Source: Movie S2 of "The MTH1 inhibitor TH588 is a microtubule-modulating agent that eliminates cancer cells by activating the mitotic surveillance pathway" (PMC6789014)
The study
The authors ask how TH588, a small molecule developed as an inhibitor of the enzyme MTH1, acts on cultured human H460 lung cancer cells. They combine a pooled CRISPR screen with fixed-cell staining, flow cytometry and live imaging.

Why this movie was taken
It is one of three movies of DNA-stained cells used to follow chromosome congression and segregation in live cells: DMSO control (Movie S1), 4 µM TH588 (this one) and 8 µM TH588 (Movie S3). The file opens with a title card naming the dye, cells and dose; a single greyscale panel follows. The signal is SiR-DNA Hoechst, a live-cell DNA dye, so only DNA is visible; spindle and cell outlines are not marked. The cells were unsynchronized; dye was added 16 h and TH588 2 h before imaging began. Images were taken every 10 min on a widefield screening microscope. No clock or scale bar is visible in the frames supplied; total duration is not stated, and movie frames may not match acquired images one to one.

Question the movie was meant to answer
In cells exposed to 4 µM TH588, how do the chromosomes behave during mitosis, how long does mitosis take, and how does it end?

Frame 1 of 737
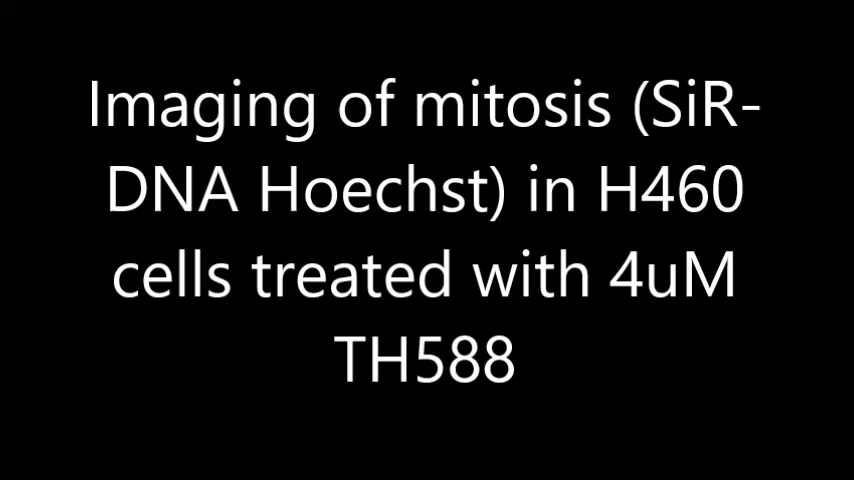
The system is a population of H460 lung cancer cells dividing out of step with one another, followed through their DNA alone. In a normal division, the cell condenses its chromosomes, the nuclear envelope breaks down, and spindle microtubules capture the kinetochores. Motors and microtubule turnover then bring the chromosomes to a metaphase plate. Unattached kinetochores keep the spindle assembly checkpoint on, which restrains APC/C; once all are attached, APC/C triggers loss of cyclin B and securin, separase cuts cohesin, and sister chromatids part. In most cultured human cells this takes roughly an hour, only a handful of images at 10-minute sampling.

The experiment asks whether 4 µM TH588 disturbs this sequence. MTH1 clears oxidised nucleotides, so its loss alone would not obviously stall congression. Other work has reported that TH588 impairs microtubule assembly, which would predict scattered chromosomes, a prolonged checkpoint arrest, and then missegregation, slippage into interphase without division, or death. SiR-DNA cannot show the spindle, so its state must be inferred from the chromosomes, and the dye itself can stress cycling cells, making the DMSO movie essential.

This frame is only the title card, naming dye, cells and dose; no cell is visible, so their starting state is still unknown.

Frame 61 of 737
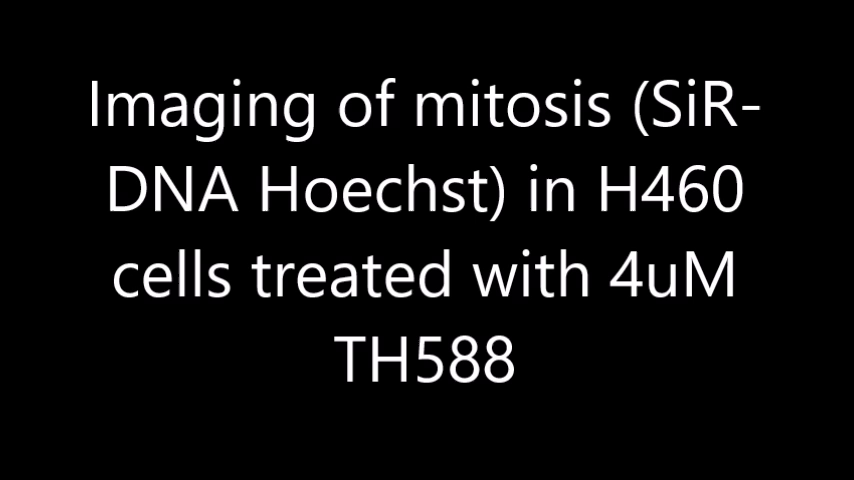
The cells are still unseen: the title card holds through this whole interval, so nothing about chromosome behaviour under 4 µM TH588 can be read yet. These 60 frames also represent no biological time, so they must not be counted toward the length of any mitosis.

When the cells do appear, they will already have had about two hours of drug. Any cell that entered mitosis in that window, if TH588 does hamper the spindle, could already be held with condensed, unaligned chromosomes, and its true arrest would be longer than the movie can show. The cleanest measurements will therefore come from cells that start with a smooth interphase nucleus and condense their chromosomes on camera.

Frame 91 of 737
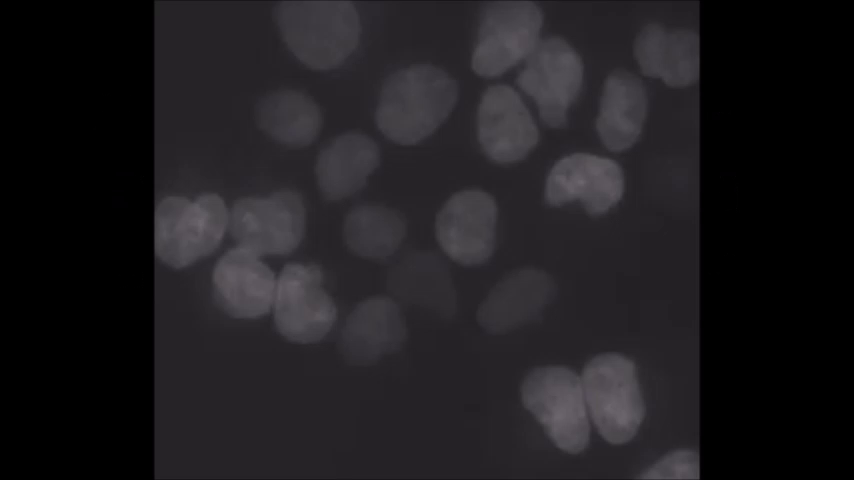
The H460 cells come into view in interphase: about twenty nuclei carry diffuse, finely textured chromatin inside smooth borders, with darker patches that are probably nucleoli. No nucleus shows the compact, bright DNA of a mitotic cell. After about two hours in 4 µM TH588, this field therefore holds no visible backlog of arrested cells. With so few cells that does not argue against a spindle effect, because only one or two would be expected to enter mitosis in two hours. It does mean that divisions here can be timed from their start.

Several nuclei are indented or lobed, notably a kidney-shaped one and some in the crowded cluster. Such shapes can follow faulty mitosis, but they are also common in cancer lines, and overlapping neighbours can mimic them, so they are a baseline rather than a drug effect. The closely paired nuclei could be sisters, neighbours or one binucleate cell; DNA alone cannot tell.

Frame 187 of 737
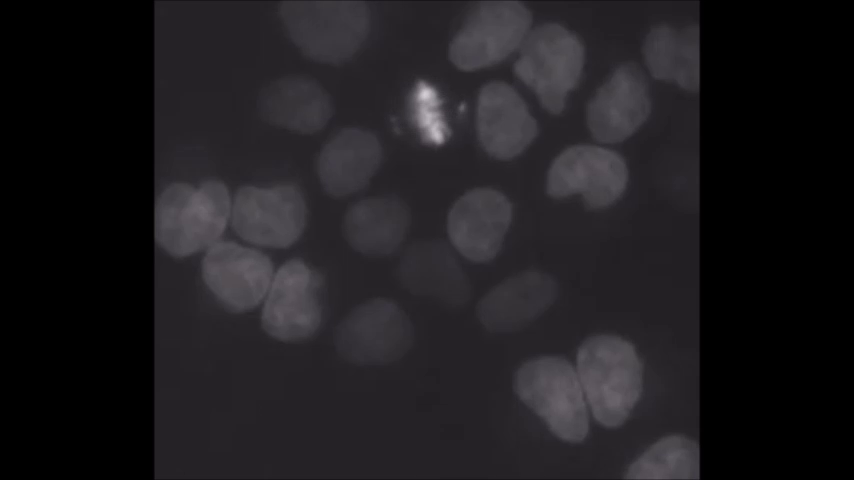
One H460 cell enters mitosis on camera and stalls short of complete alignment. Its nuclear border becomes uneven, then the chromatin condenses into scattered, bright chromosomes, and most of these soon gather into a plate. A few chromosomes stay well off the plate on both sides, where the two poles should lie, and some are still there in this frame. The plate implies a largely working bipolar spindle, so 4 µM TH588 has not abolished microtubules in this cell.

The failure is selective: chromosomes near the poles probably cannot be carried to the equator, a step needing CENP-E and dynamic microtubules. Reduced microtubule assembly would fit, but DNA alone cannot exclude a motor or attachment fault. Unattached kinetochores on these stragglers probably keep the checkpoint on, which fits the absence of anaphase. The plate meanwhile rotates and now looks looser, suggesting alignment is being held rather than completed. The other nuclei remain in interphase, so this is one cell, and some delay could occur in controls.

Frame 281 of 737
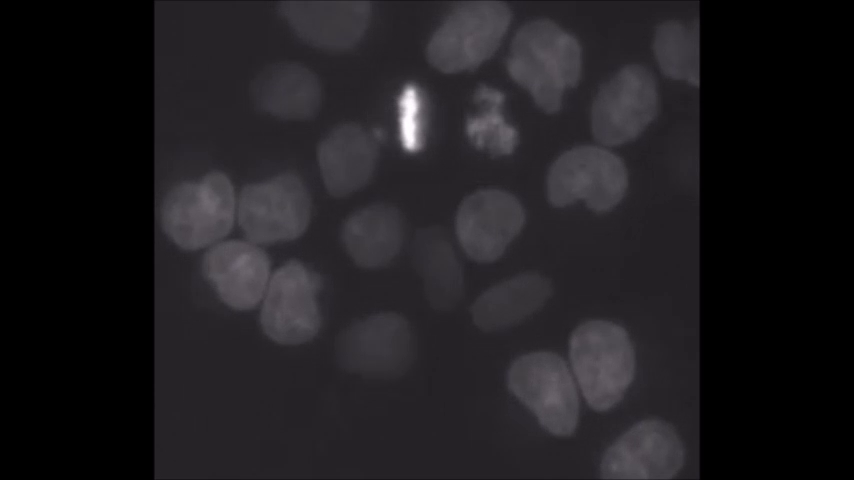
The first mitotic cell holds in metaphase, most probably because its spindle assembly checkpoint is still active. The straggler on the side facing the second mitotic cell disappears early, having either joined the plate or left focus. At least one faint piece of chromatin stays near the opposite pole, fading and returning but never seen reaching the plate. Work in other cells shows that a single unattached kinetochore can delay anaphase, which fits this plate staying unsplit throughout, although a chromosome fragment could look similar.

The plate has become narrow and straight, so the looseness I read earlier as failing alignment was transient. Its spindle evidently sustains ordered bipolar alignment at 4 µM TH588, pointing to a partial defect in polar chromosome capture or transport.

The neighbouring cell has now entered mitosis: its smooth nucleus has become an irregular mass of condensing chromosomes, probably around nuclear envelope breakdown. Its scatter is still normal for this stage, so whether it aligns fully will be an independent test.

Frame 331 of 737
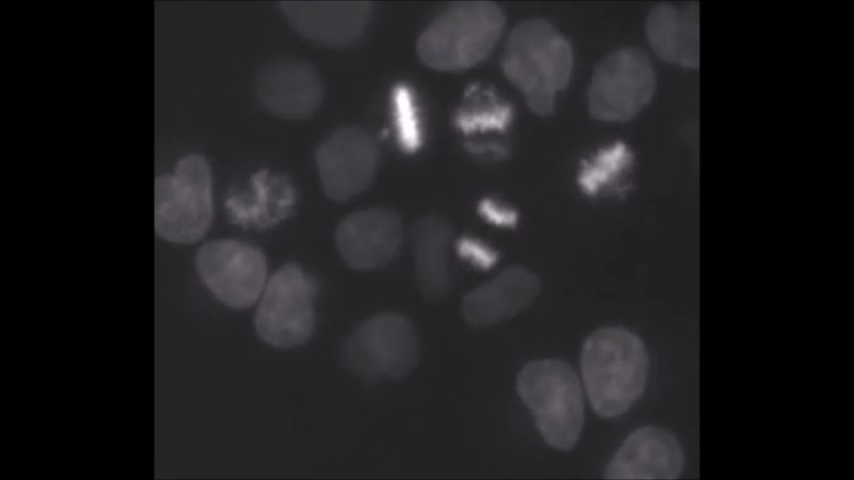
The cells now diverge: at the same 4 µM TH588, one completes anaphase while others stall with chromosomes near the poles. The cell below the second mitotic cell goes from a smooth nucleus through condensation and a loose plate to two well-separated sister sets, with no visible bridge or laggard. Its checkpoint was evidently satisfied and separase activated. At one new image about every 4.3 frames, this took roughly 70 minutes from first condensation to sister separation, so the dose does not block mitosis outright.

The second cell fails the alignment test. It builds a plate early, yet many chromosomes remain as caps around both poles, more than in the first cell, which still holds its plate with a polar speck. Two independent cases strengthen the idea of faulty polar congression, probably from altered microtubule dynamics. The formerly kidney-shaped nucleus has also condensed and formed a plate, with a few chromosomes still off one side; it is too early to call that arrest. A cell in the cluster opposite has just condensed its chromosomes. Differences in how many chromosomes start near the poles, or in how they attach, may explain the different outcomes.

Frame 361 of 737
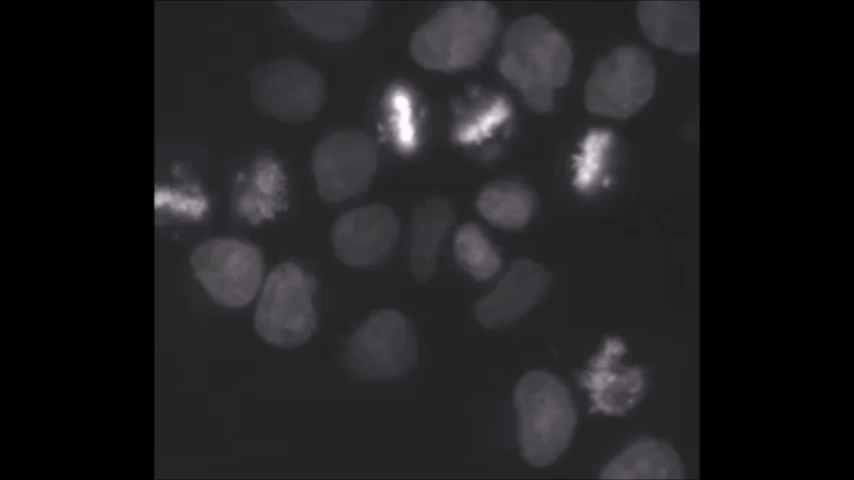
The divided cell finishes mitotic exit: both daughters decondense their chromatin into smooth single nuclei with no visible micronucleus, as expected once Cdk1 activity falls and the envelope reforms.

The arrested cells, by contrast, remain in a slow struggle to align. The second cell's polar caps thin to a few scattered chromosomes while its plate persists, so some polar chromosomes are probably still being captured. The former kidney-shaped nucleus tightens its plate but leaves a chromosome outside it, with no anaphase. With a new image about every 4.3 frames, the first cell has now been held for about nine and a half hours. Its straight plate turns ragged in the final frame, with chromatin on both sides. Attachments or sister cohesion may be failing after long tension, though a focus shift could contribute.

Two more cells enter mitosis. One, at the field edge, passes through a ring and quickly forms a plate with off-plate chromosomes; the other is still scattered. The edge cell's neighbour, which condensed earlier, gathers a plate with chromosomes on both sides and then becomes a round granular mass, so it has either lost alignment or turned to show its plate face-on.

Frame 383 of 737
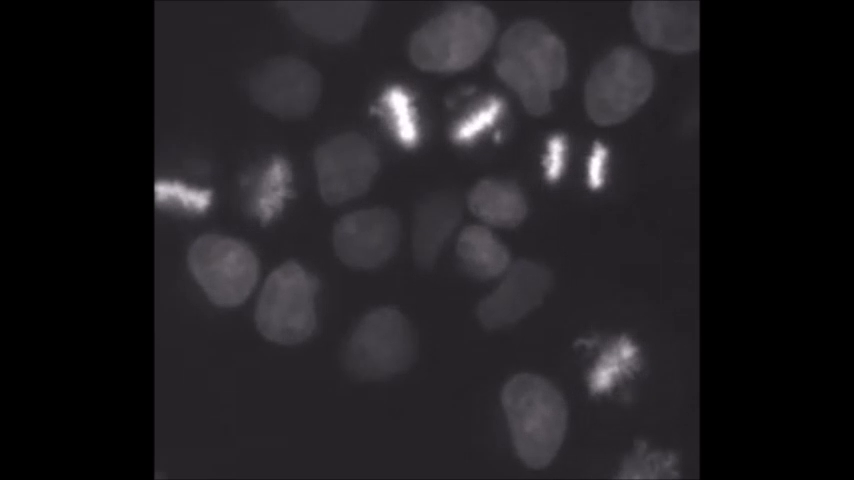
The former kidney-shaped nucleus's cell satisfies its checkpoint and divides. Its last visible off-plate chromosome disappears, probably by joining the plate. The plate then holds compact for two or three images before splitting into two parallel sister sets, which move apart with no visible bridge or laggard. That order is what is expected if the final kinetochore's attachment releases APC/C, so at 4 µM TH588 late congression can still succeed.

Slow capture also appears elsewhere. The field-edge cell clears most stragglers into a straight plate. The scattered cell gathers a plate but leaves chromosomes looping off one side. The edge cell's neighbour narrows into a loose, band-like mass, so it may have been tilted rather than unable to align.

The first two mitotic cells still hold plates with off-plate chromatin and do not divide. The first cell's plate is compact again, weakening my suggestion of failing cohesion. A corner cell has just condensed its chromosomes, adding to the mitotic fraction.

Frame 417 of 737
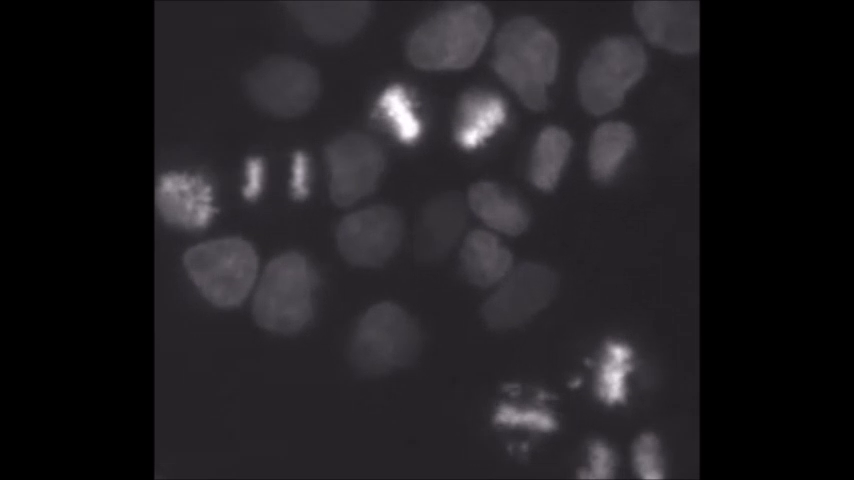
Checkpoint release now separates cells that clear their last chromosomes from cells that do not. The edge cell's neighbour draws its loose band into a narrow plate, holds it for a few images, then splits cleanly. With a new image about every 4.3 frames, it took roughly three hours and twenty minutes from condensation, so it was delayed but not blocked. The corner cell goes from condensed chromosomes to sister separation in about an hour, although the field edge crops it. The former kidney-shaped nucleus's daughters decondense without a visible micronucleus.

A further cell, smooth at first, condenses, passes through a ring and forms a plate within a few images, yet leaves clusters toward both poles. This repeats the polar defect, though it is too early to call arrest. The scattered cell tightens its plate but keeps stragglers outside it.

The edge cell's straight plate broadens into a rosette with arms pointing outward, probably a spindle tilted to show the plate face-on, although lost alignment is possible. The first two cells remain undivided.

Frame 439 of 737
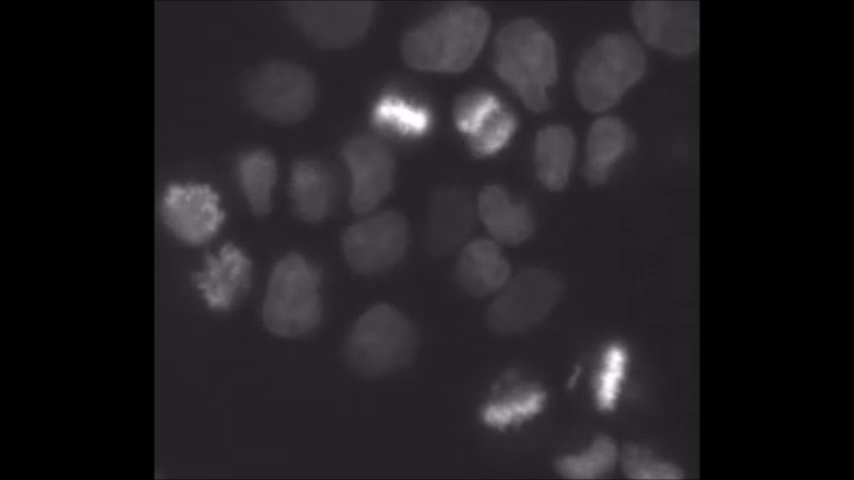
Prolonged arrest now appears to end in one of the two earliest arrested cells, the one nearer the previously divided daughters. Its plate stays single until the last image, then becomes two closely spaced, parallel bands with hazy chromatin still beside them. This is probably anaphase after hours of delay, but sisters pulled apart by cohesion fatigue, or a rolled plate, could look similar; wider separation and decondensation would decide. Its companion still holds an undivided plate.

Polar congression continues slowly elsewhere. The cell that recently left clusters at both poles clears one side first and thins the other to a faint remnant, while the formerly scattered cell straightens its plate but retains a rod-like straggler, probably a single chromosome.

Beside the edge cell, another nucleus condenses, scatters its chromosomes and passes through a ring, without yet forming a plate. The edge cell's persistent rosette still fits a face-on plate. The recently separated sister sets nearby and in the corner decondense without obvious micronuclei.

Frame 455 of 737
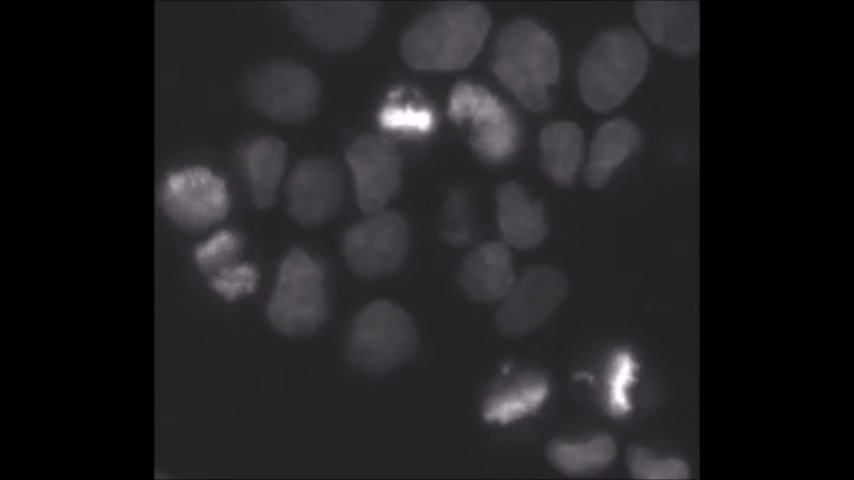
The long-arrested cell beside the earlier daughters exits mitosis by anaphase. Its two bands move apart, then swell and lose contrast as the chromatin decondenses, so cohesion fatigue without exit is now unlikely. Separation looks poor: the two masses end up joined or overlapping as one curved, lobed body. A chromatin bridge, sets drifting back together after weak spindle elongation, or overlap in projection could each explain it, and DNA alone cannot show whether cytokinesis succeeds. Its companion keeps its plate, and chromatin reappears off one side, so alignment there remains incomplete or unstable.

One of the two rosette cells at the field edge stays round and radial, then splits into two sets within about one image. That speed suggests its plate was being seen face-on; its neighbour remains granular and undivided.

The two plates farther away stay locked, each with an outlying chromosome. The rod-like one pivots and bends without reaching the plate, so it is probably mobile but not stably bi-oriented, enough to sustain checkpoint signalling.

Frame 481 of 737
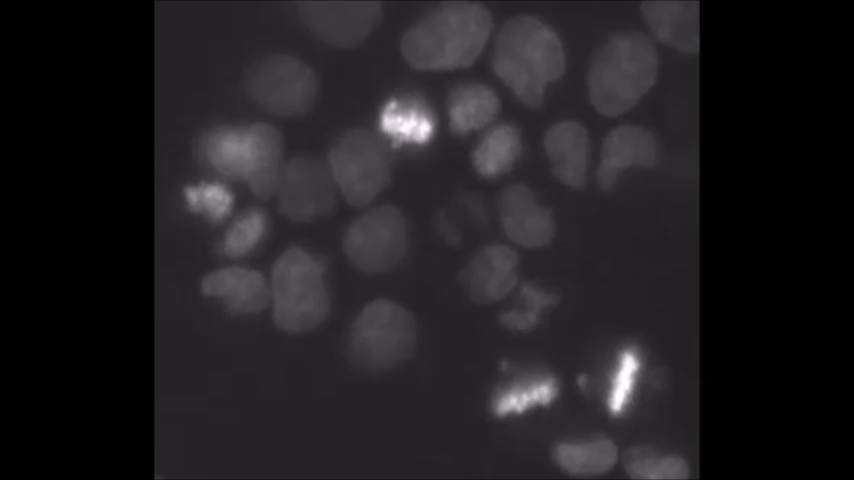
The checkpoint-released outcomes I left open now resolve as divisions. The long-arrested cell beside the earlier daughters separates fully: its joined, lobed chromatin becomes two distinct, rounding nuclei, so a lasting bridge or re-merging is unlikely and overlap or slow separation explains the earlier shape better. A delay of more than six hours at 4 µM TH588 can therefore still end in anaphase.

The remaining rosette cell at the field edge resolves into two bands and then parts about five hours after condensing, one sister set sharp and the other blurred. That focal difference implies a tilted spindle, supporting a face-on plate over lost alignment. Its earlier-dividing neighbour's daughters decondense, one into an uneven, lobed nucleus, which could reflect imperfect segregation or just its orientation. A very dim cell beside the earlier daughters carries its chromosomes on a plate and splits them in the last image, about 80 minutes after condensing.

The companion holds its plate with chromatin looping off one side, then broadens raggedly in the last image; early anaphase and plate loosening both remain possible. The two distant plates narrow but keep their stragglers and do not split. A smooth nucleus above them turns ragged and gapped, probably entering mitosis.

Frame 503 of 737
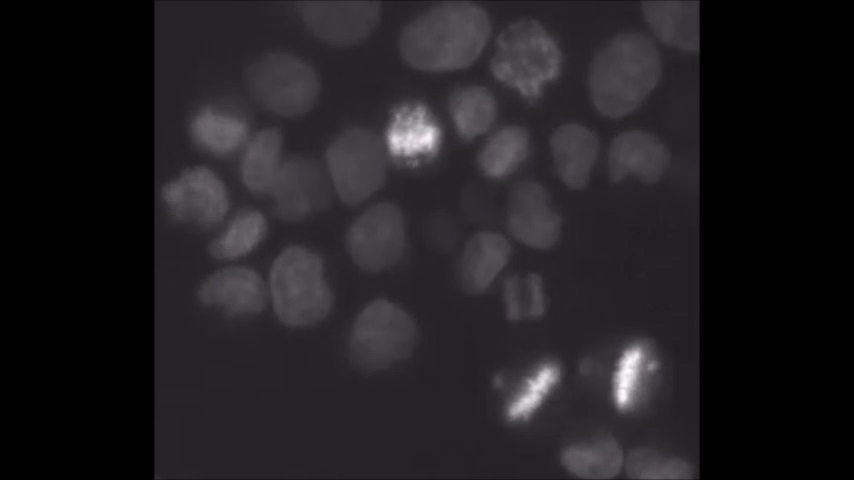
The two outcomes of mitosis at 4 µM TH588 now occur side by side. The ragged nucleus above the distant plates was indeed entering mitosis: its chromosomes gather from a star-like mass into a narrow plate, then split into two clean parallel sister sets. At about one image per 4.3 frames, that is about an hour, so its checkpoint was satisfied promptly. Its DNA is unusually dim; it may carry less dye, and perhaps less drug, though focus could also contribute.

The companion deteriorates. Its plate breaks into granular chromatin spreading toward both poles without parting into two sets, so plate loosening now explains its broadening better than early anaphase. After some 15 hours in mitosis, spindle pulling may be separating sisters before securin loss (cohesion fatigue), or attachments may be failing.

The two distant plates stay undivided; their outlying chromosomes fade and reappear, and the plate farther from the companion now has chromatin near both poles. The edge cell's daughters decondense, one remaining lobed, while a large nucleus above condenses into threads, entering mitosis.

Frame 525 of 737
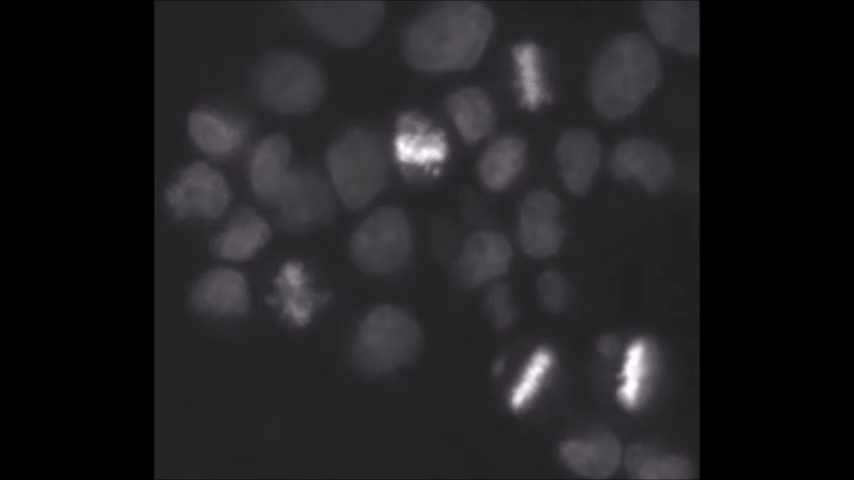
Spindles at 4 µM TH588 can still congress chromosomes quickly in some cells. The large upper nucleus goes from condensed threads to a narrow plate within about three images, with no chromosome clearly left at a pole. It has not split, but has held the plate too briefly to call delayed. A nucleus in the opposite cluster condenses, scatters its chromosomes and gathers a loose band with others still around it, normal for prometaphase.

The dim cell completes mitosis: its sister sets move well apart and decondense without a visible bridge or micronucleus.

The companion does not exit. Its central band re-forms, with granular chromatin mostly toward one pole, so plate loss is partial; persistent attachments probably still align some chromosomes.

The distant plates stay unsplit. In the one farther from the companion, the piece near one pole disappears, through capture or defocus, while the piece near the opposite pole persists, probably sustaining the checkpoint.

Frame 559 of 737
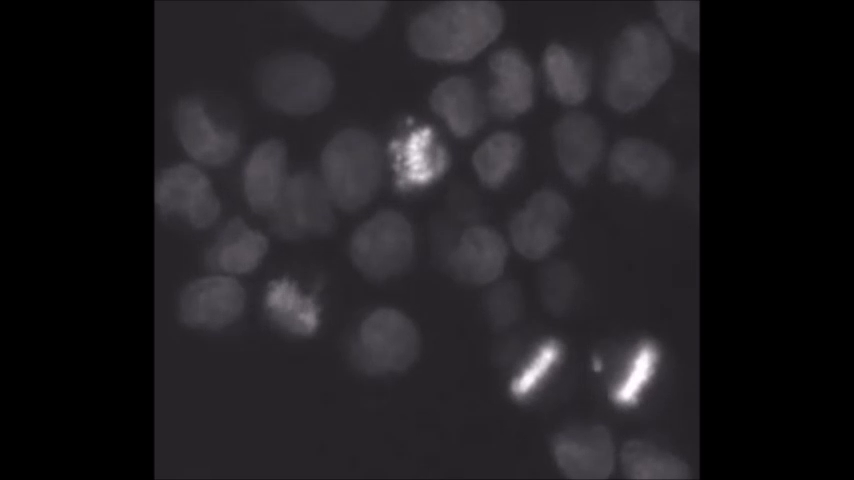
The large upper cell satisfies its checkpoint and divides normally. Its plate splits into two parallel sister sets, still touching at their ends, which part fully within about one image and then swell and decondense, with no visible bridge, laggard or micronucleus. From condensed threads to anaphase took about an hour, with images about 4.3 frames apart, so 4 µM TH588 leaves some spindles fully competent.

The companion goes the other way. Its partly re-formed band tilts, grows ragged and breaks into many small condensed granules on both sides. The granules fit single chromatids scattered by cohesion fatigue, though whole chromosomes losing attachment could look similar. The chromatin neither decondenses nor collapses into smooth balls, so the cell has neither slipped out of mitosis nor visibly died.

The cluster cell loses its loose band, appears as a round granular mass, then regains an oblique, fuzzy band; unstable alignment or a turning spindle could explain this. Both distant plates remain unsplit. The nearer one's straggler is no longer visible, while the farther one's becomes sharp, so that cell's checkpoint is probably still held.

